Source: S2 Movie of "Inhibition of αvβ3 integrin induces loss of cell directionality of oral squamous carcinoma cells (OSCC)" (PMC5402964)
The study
The authors test how DisBa-01, a recombinant RGD-containing snake-venom disintegrin that binds integrins, affects the migration and adhesion of human fibroblasts and oral squamous carcinoma cells (OSCC) in a fibronectin-rich environment.

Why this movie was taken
It is the OSCC part of the migration assay; a companion movie shows fibroblasts. SCC25 cells, a highly invasive human OSCC line, were plated in serum-free medium on glass-bottomed dishes coated with fibronectin (2 µg/mL) and left for 1 hour before imaging. Three rows: top, fibronectin only (Control); middle, 2 µM DisBa-01 added to the media; bottom, 2 µM DisBa-01 in the substrate coating. Left column: transmitted-light images without fluorescent marker (labelled DIC; the methods say phase microscopy, 10x objective). Right column: paths of individually tracked migratory cells, drawn in shades of grey to black whose meaning is not stated. One frame every 10 min for 8 h; printed clock 00:00 to 08:00 (hours:minutes). No scale bar.

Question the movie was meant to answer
Does DisBa-01, in the media or in the substrate, change how these cells move on fibronectin, in speed, path or grouping, compared with control?

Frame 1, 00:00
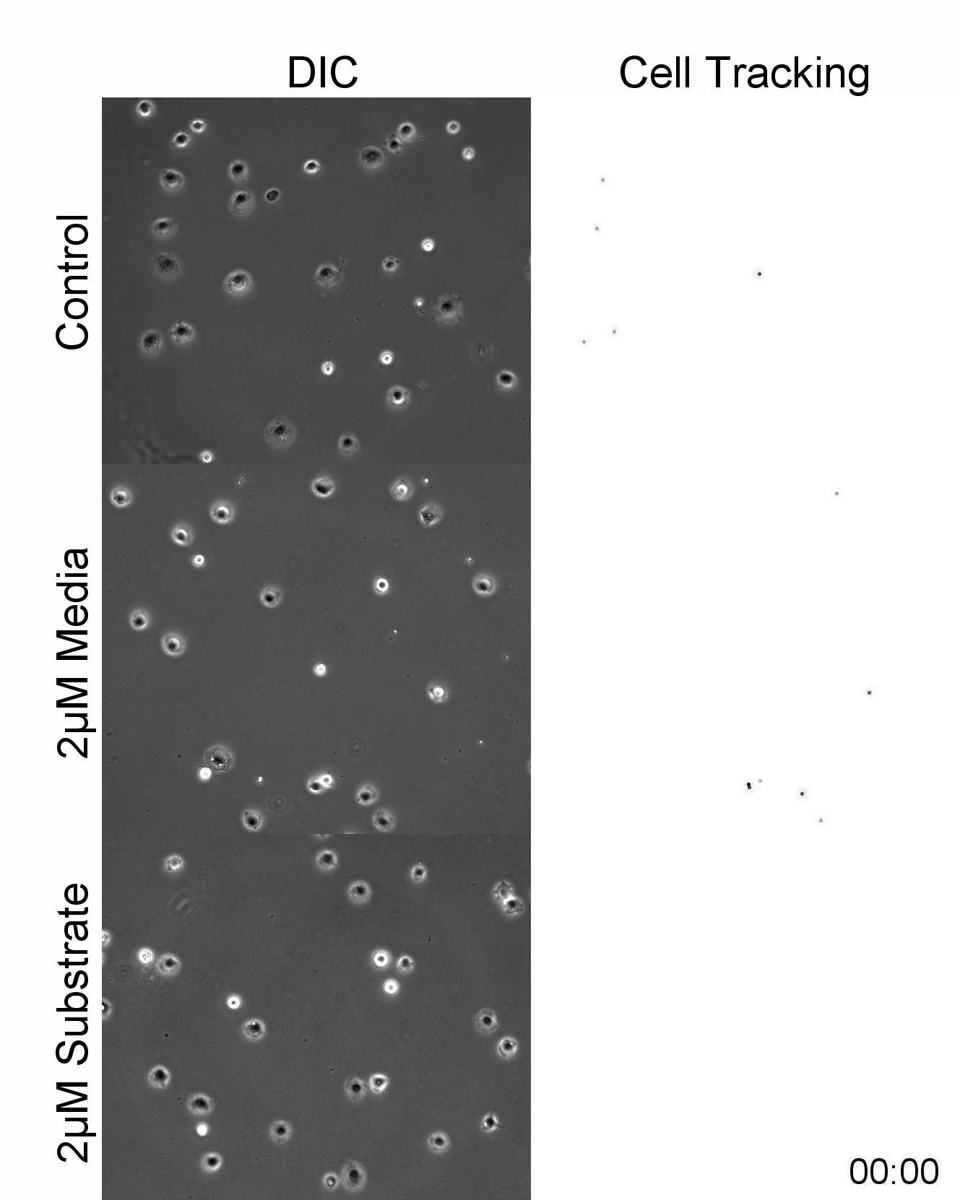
SCC25 cells are carcinoma cells from oral squamous epithelium, here settling singly onto fibronectin. Integrins on such cells, typically α5β1 and αv-family receptors, grip fibronectin's RGD motif, cluster into adhesions and link to actin. Rac- and Arp2/3-driven protrusion then flattens the cell, and a cell crawls once protrusion becomes one-sided and its adhesions turn over. With no serum, the fibronectin coat is the main adhesive cue supplied. DisBa-01 carries the same RGD motif and binds αvβ3 about 100 times more tightly than α5β1 [PMC8835904]. In the medium it can compete with fibronectin, chiefly for αvβ3, whereas in the coat it may disturb adhesion or act as an immobilized ligand that integrins can pull on.

About an hour after plating, the cells are in early spreading, with little polarity. Many have a dark, thick cell body ringed by a thin, roughly circular skirt of lamella, which means protrusion is still going out in all directions. Small, bright, round cells in every row have barely spread, are poorly attached or have rounded for mitosis. A few control cells have very broad skirts, but typical spread size is alike in the three rows, so DisBa-01 has not visibly slowed early spreading. Most cells stand alone, with a few close pairs, and the tracks are only starting points, so motility cannot yet be judged.

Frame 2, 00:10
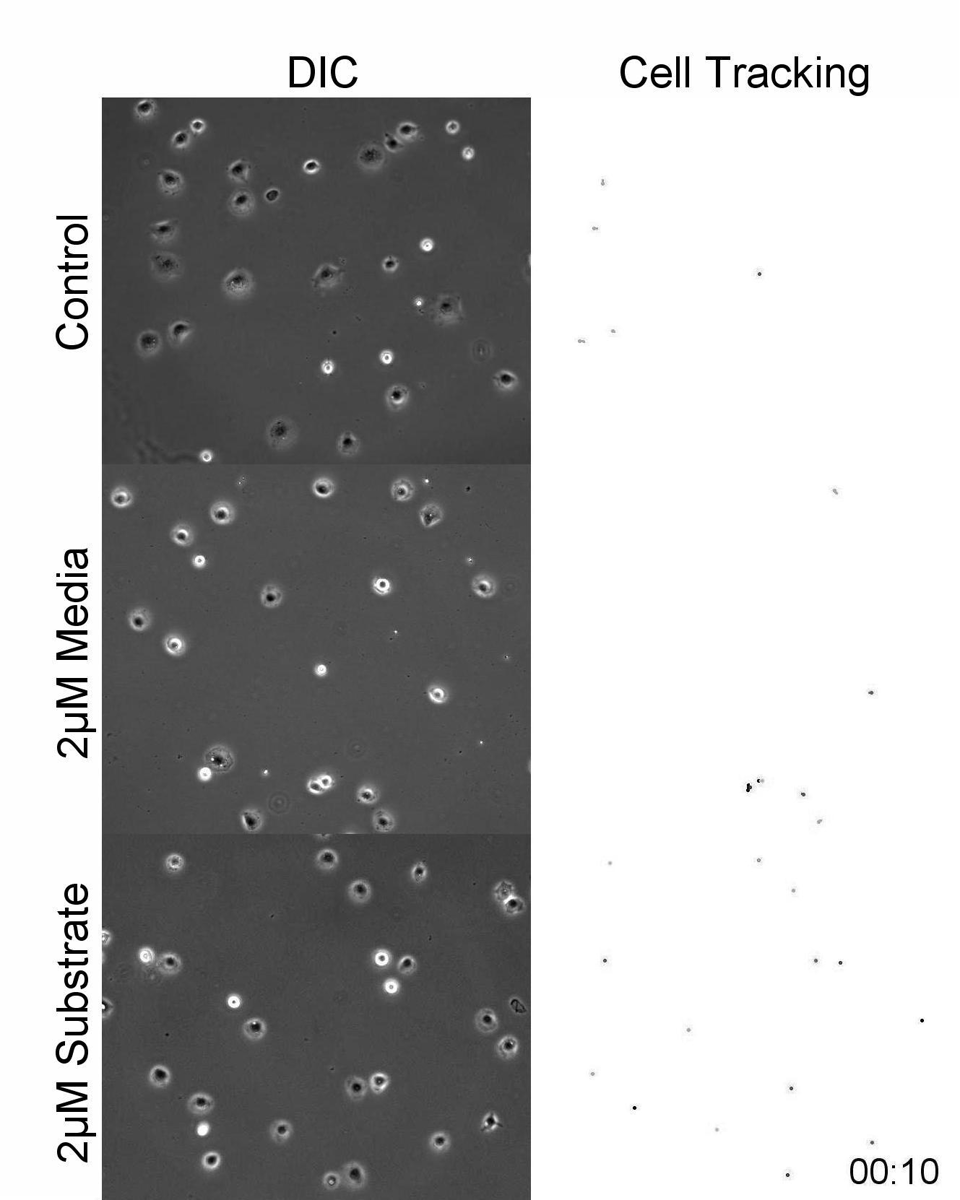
Some control cells are beginning to break symmetry, the step that turns spreading into crawling. On the left side of the control field, a few cells have traded an even or ragged skirt for a lamella that is broader on one side, with the cell body offset, and their tracks have lengthened by only a fraction of a cell width. Probably Rac-driven actin assembly is winning at one edge while contractility restrains the rest, with fibronectin-bound integrins giving the new front its grip.

With DisBa-01 in the medium, most cells stay round. Several carry a bright crescent beside the cell body, but it was already there at 00:00 and lies on much the same side in neighbouring cells, so it probably reflects cell thickness in phase contrast and not a new front. Their tracks have moved about as little. On the DisBa-01 coating, cells remain nearly circular and in place. Their tracks first appear now as single points, so they give no displacement yet. The unspread round cells persist in every row. Ten minutes cannot establish a treatment difference.

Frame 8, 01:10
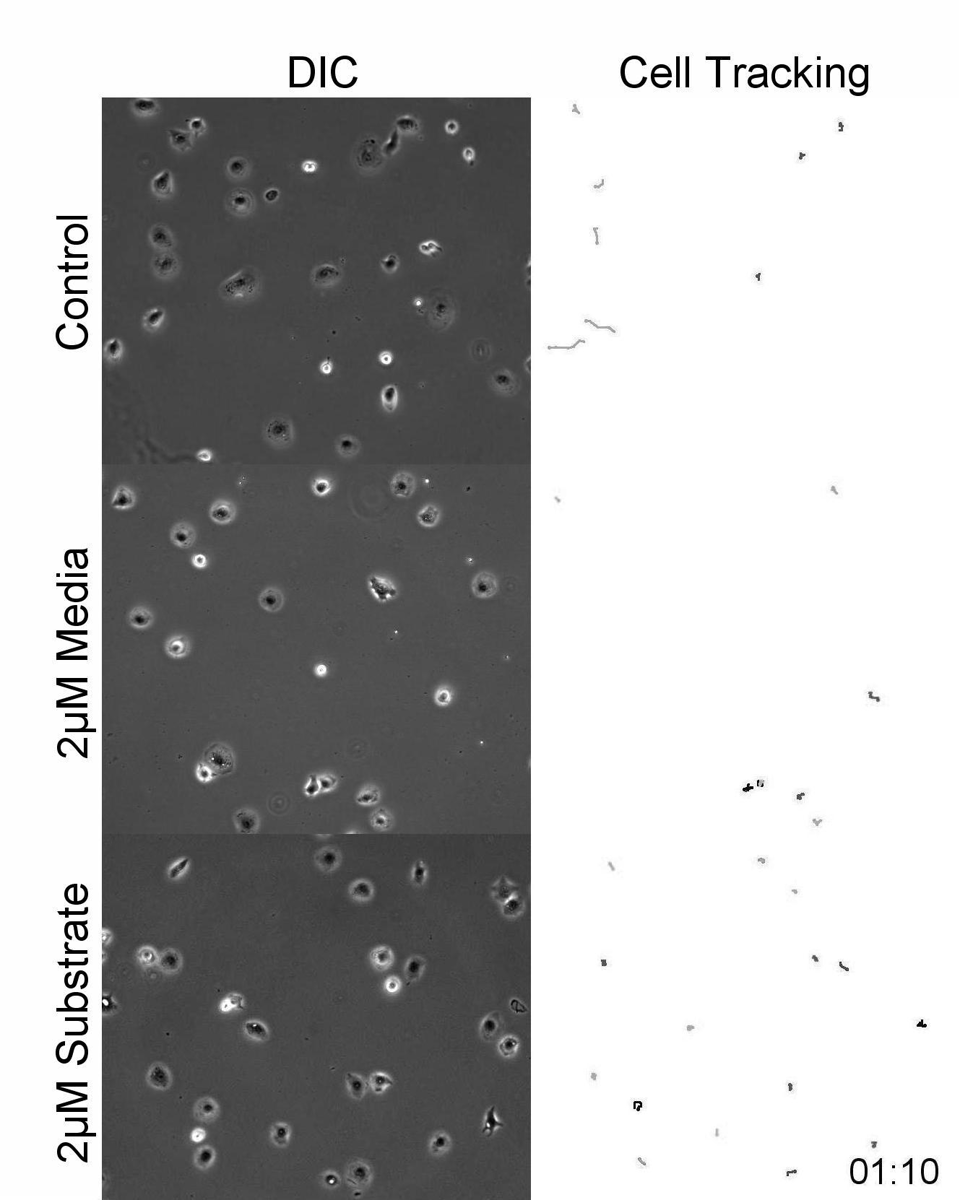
A few control cells have gone from polarizing to crawling, and the first SCC25 cells are dividing, while most cells in all rows are still spreading or shifting on the spot. Two neighbouring cells at the lower left of the control field each keep a persistent leftward heading and travel a little over a cell width in the hour. Probably new fibronectin adhesions form under the front while myosin contraction and adhesion release free the rear. Another control cell moves down until it meets its neighbour, and the two remain in contact.

Some of the bright round cells were in mitosis. A control sphere cleaves from about 00:30 and a second rounds up and becomes two-lobed by 01:10. On the DisBa-01 coating, a sphere elongates and splits between 00:40 and 00:50; one daughter starts to spread while the other stays spherical, touching it. Cytokinesis therefore works on the coat, although these sisters regain adhesion unequally.

With DisBa-01 in the medium, tracks stay short and most cells round, although one compact cell spreads into an irregular, ruffled or blebbing shape. On the coating, other round cells flatten and some become spindle-shaped or angular, so spreading and polarization proceed there without sustained travel. The control's lead still rests on very few cells, since most control cells also barely move.

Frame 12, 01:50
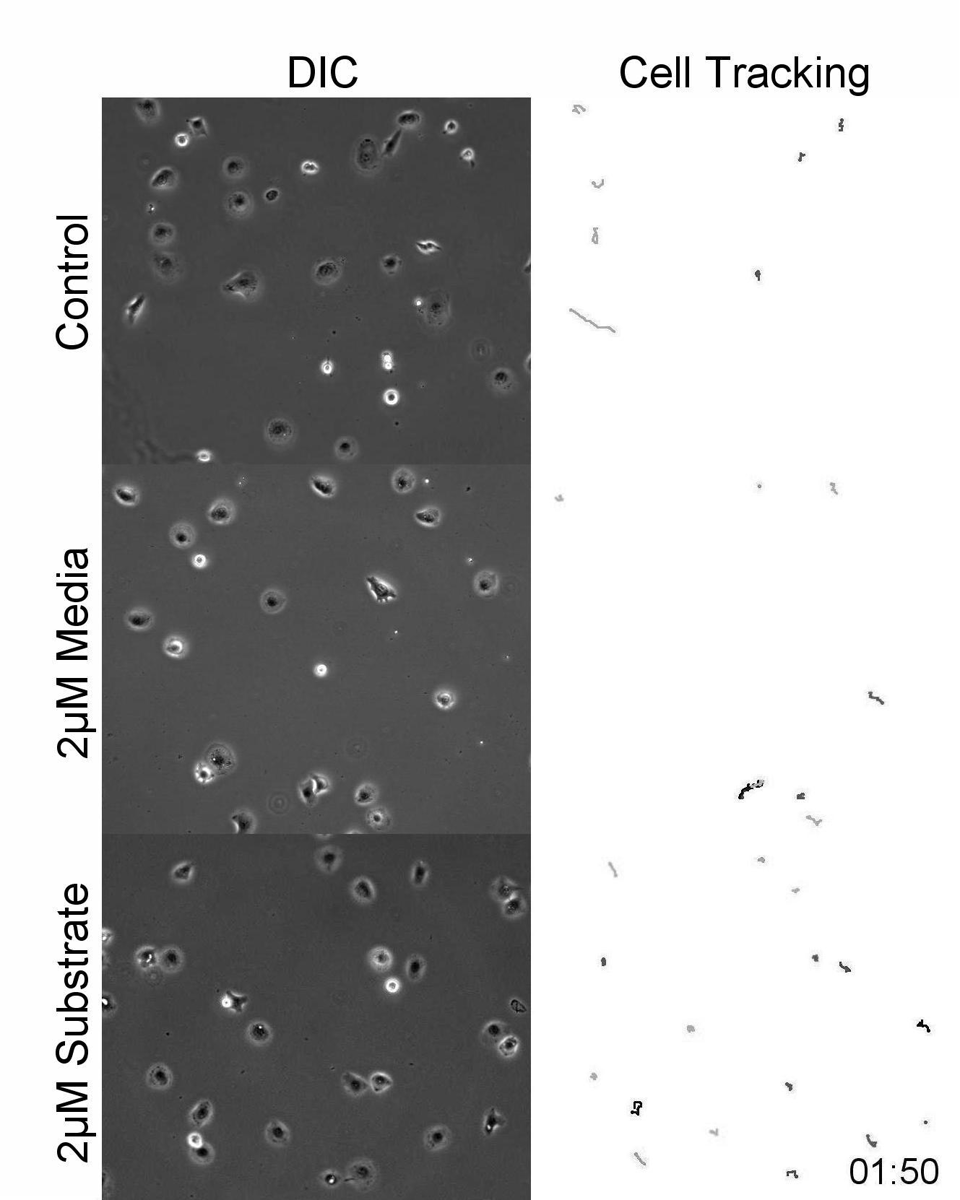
Control SCC25 cells now show the sharpest contrast between one committed migrant and neighbours that mostly stay put. The remaining crawler on the left has drawn out into a spindle and keeps its heading toward upper left, so its front-rear axis is stable. Its leading neighbour has left the field and its track was dropped, so that lost path is not a stop. The control cell that had met its neighbour has begun to double back, possibly a contact response.

More control cells are dividing: one bright round cell becomes a two-lobed figure, as in cytokinesis, while the spread cell just below it and another at upper left round up, through mitosis or loss of adhesion.

With DisBa-01 in the medium, a bright round cell flattens and elongates, and a touching pair shifts slightly while staying pressed together. On the DisBa-01 coating, the two unequal sisters diverge further: one is star-shaped with pointed protrusions, while the other remains a sphere against it. Nearby, a spread cell meets a round neighbour and stays in contact, while a spindle and an angular cell shorten. Both treatments therefore permit shape change, but net travel remains small.

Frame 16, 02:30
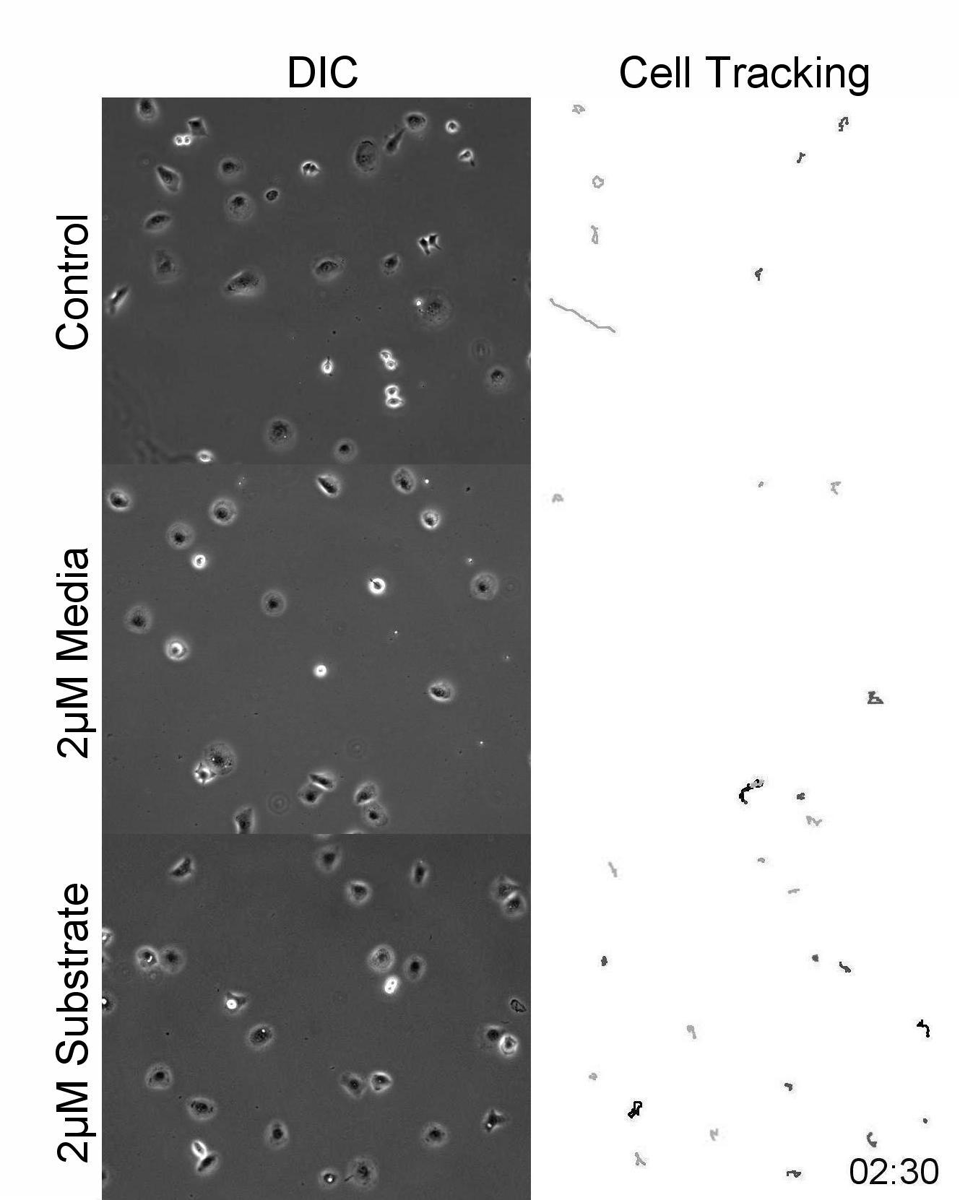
Dividing now accounts for much of the shape change, and it occurs with and without DisBa-01. Two control cells that had rounded up, one at upper left and one beside the earlier two-lobed pair, become two-lobed themselves, so their rounding was mitotic, not loss of adhesion. On the DisBa-01 coating, a bright round cell also splits into two lobes by 02:30. Cytokinesis, normally driven by an actomyosin ring, therefore proceeds there.

With DisBa-01 in the medium, the large ruffled cell abruptly retracts into a bright sphere between 02:10 and 02:20, either entering mitosis or losing its grip. A neighbouring pair stretches and rearranges but stays in contact.

The control crawler keeps its upper-left heading and nears the field's edge. The control cell that met its neighbour has backed away, leaving a gap, as in contact inhibition of locomotion. Another control cell merely closes a loop. On the coating, a spindle lengthens, then shortens again: protrusion without sustained travel.

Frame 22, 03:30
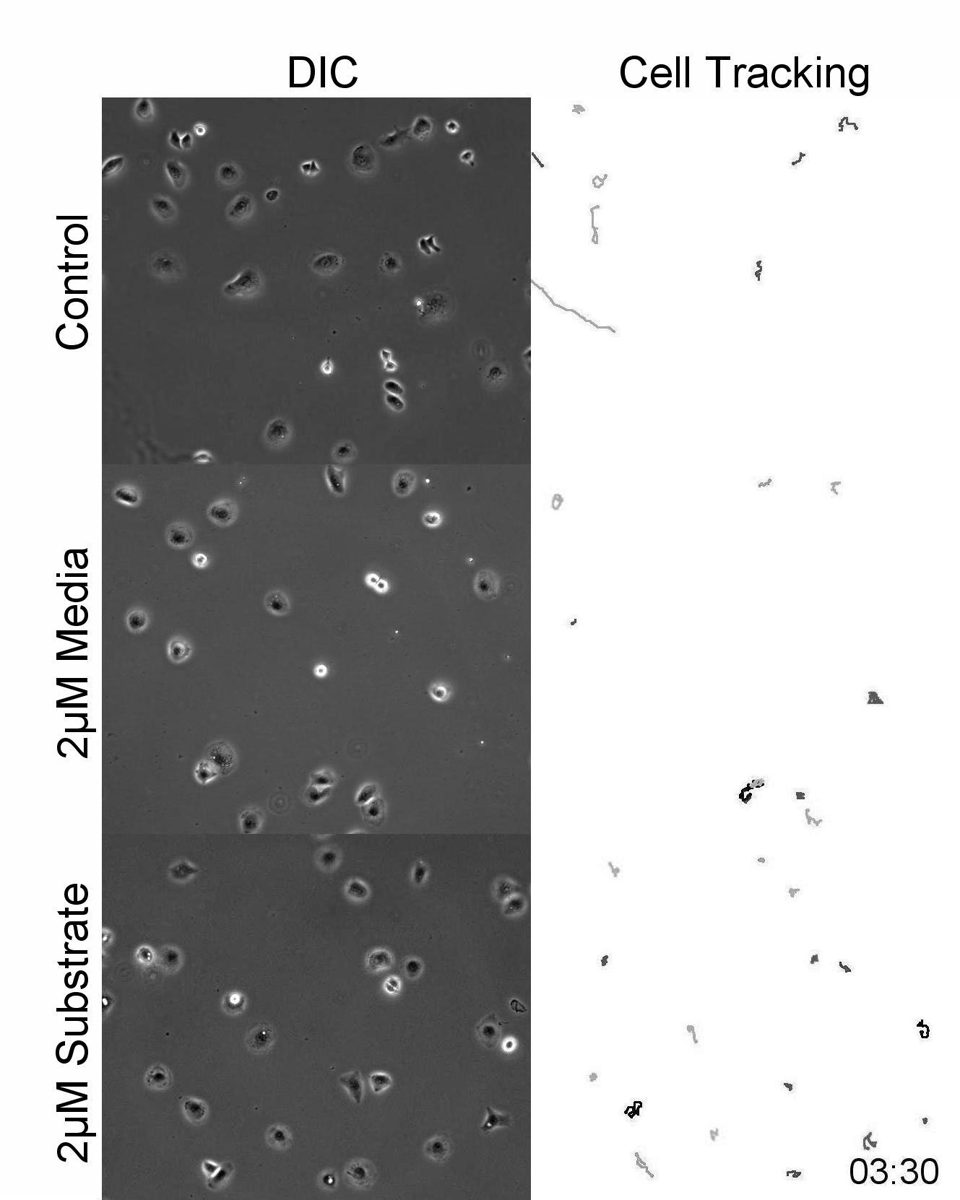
Division is now confirmed in all three rows, so DisBa-01 leaves SCC25 cytokinesis working in the medium as well as on the coat. A bright sphere in the medium row, the ruffled cell that retracted earlier, splits into two lobes by 03:00, so that retraction was mitotic and not a loss of grip. The daughters of a control division flatten by 03:30, probably rebuilding adhesions, whereas the coating row's 02:30 daughters remain more rounded.

The control crawler leaves the field on its steady heading, and another elongated cell enters at upper left, moving down and inward. The control cell that backed away from its neighbour keeps going upward, consistent with contact repulsion or a spontaneous turn.

With DisBa-01 in the medium, one cell spreads into a triangle and then contracts, and another becomes compact, while a touching pair shifts in place. On the coating, one cell rounds up by 02:50 and others reshape. At its lower edge, the spread cell that met a round neighbour now crawls away with that neighbour still attached, by nearly a cell width, so directed travel has begun on the DisBa-01 coat too. Elsewhere protrusion persists with little net movement, in most controls as well.

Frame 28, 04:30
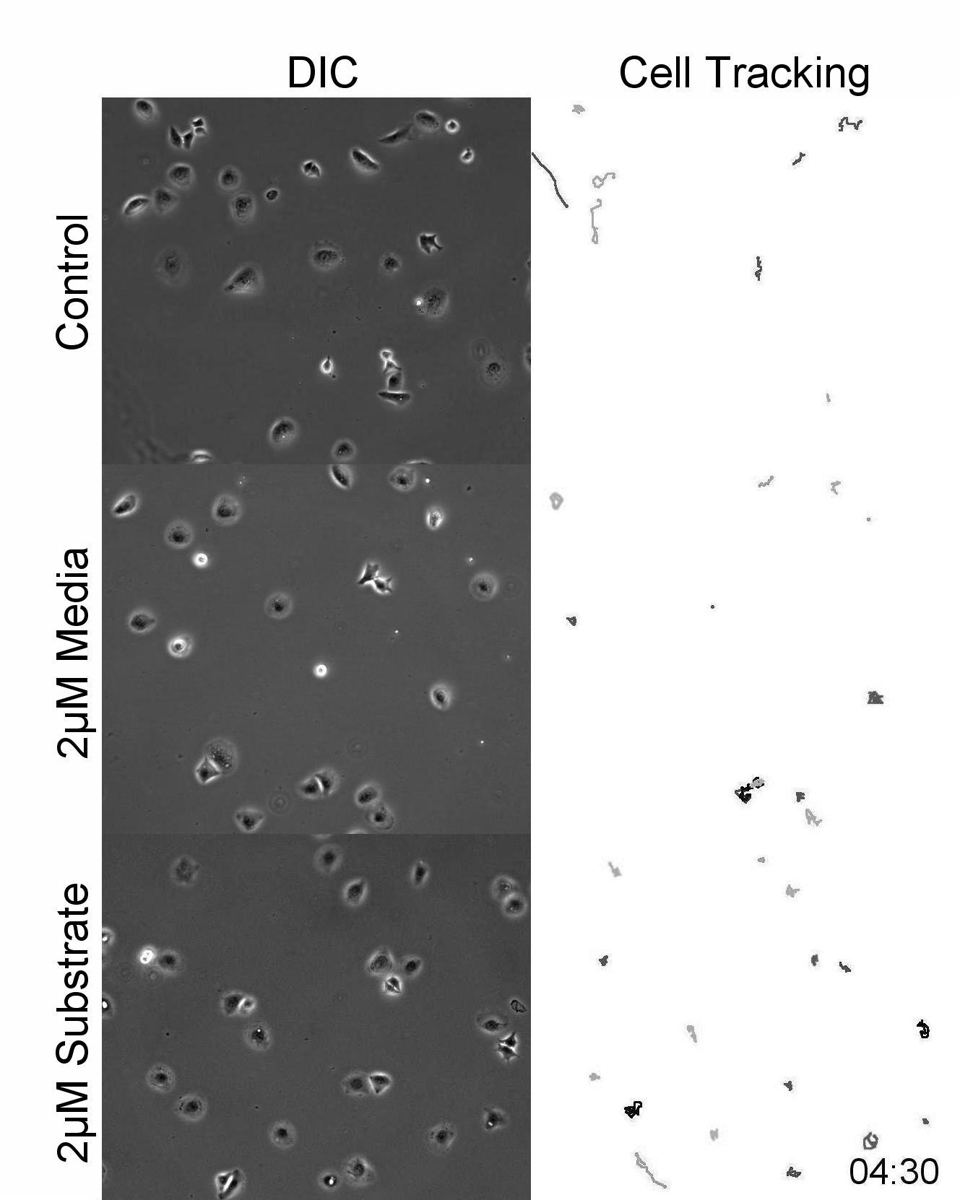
Division is turning back into spreading in both DisBa-01 rows, so integrin adhesion there still supports re-flattening after mitosis. In the medium row, the two daughters change from bright spheres to angular cells with pointed protrusions between about 03:40 and 04:00, and stay touching. On the coating, the cell that had rounded up elongates, splits by about 04:10, and has angular daughters by 04:30, so its rounding was mitotic. The timing varies widely: the coating sister that stayed spherical after its division at 00:50 flattens only between 04:20 and 04:30, more than three hours after its sibling. In the medium row, the cell that contracted from a triangle re-elongates by 04:30 without dividing, so a sphere here is not always mitotic.

The elongated control cell that entered at upper left crawls more than a cell length down and inward, making it the new persistent migrant, while a broad control cell narrows to a spindle largely in place. The control cell that had backed away from one neighbour meets another above it and stays in contact. On the coating, the coupled pair at the lower edge keeps crawling, now nearly two cell widths from its turn, and two other neighbours come into contact. Most remaining cells in every row only loop or reshape locally.

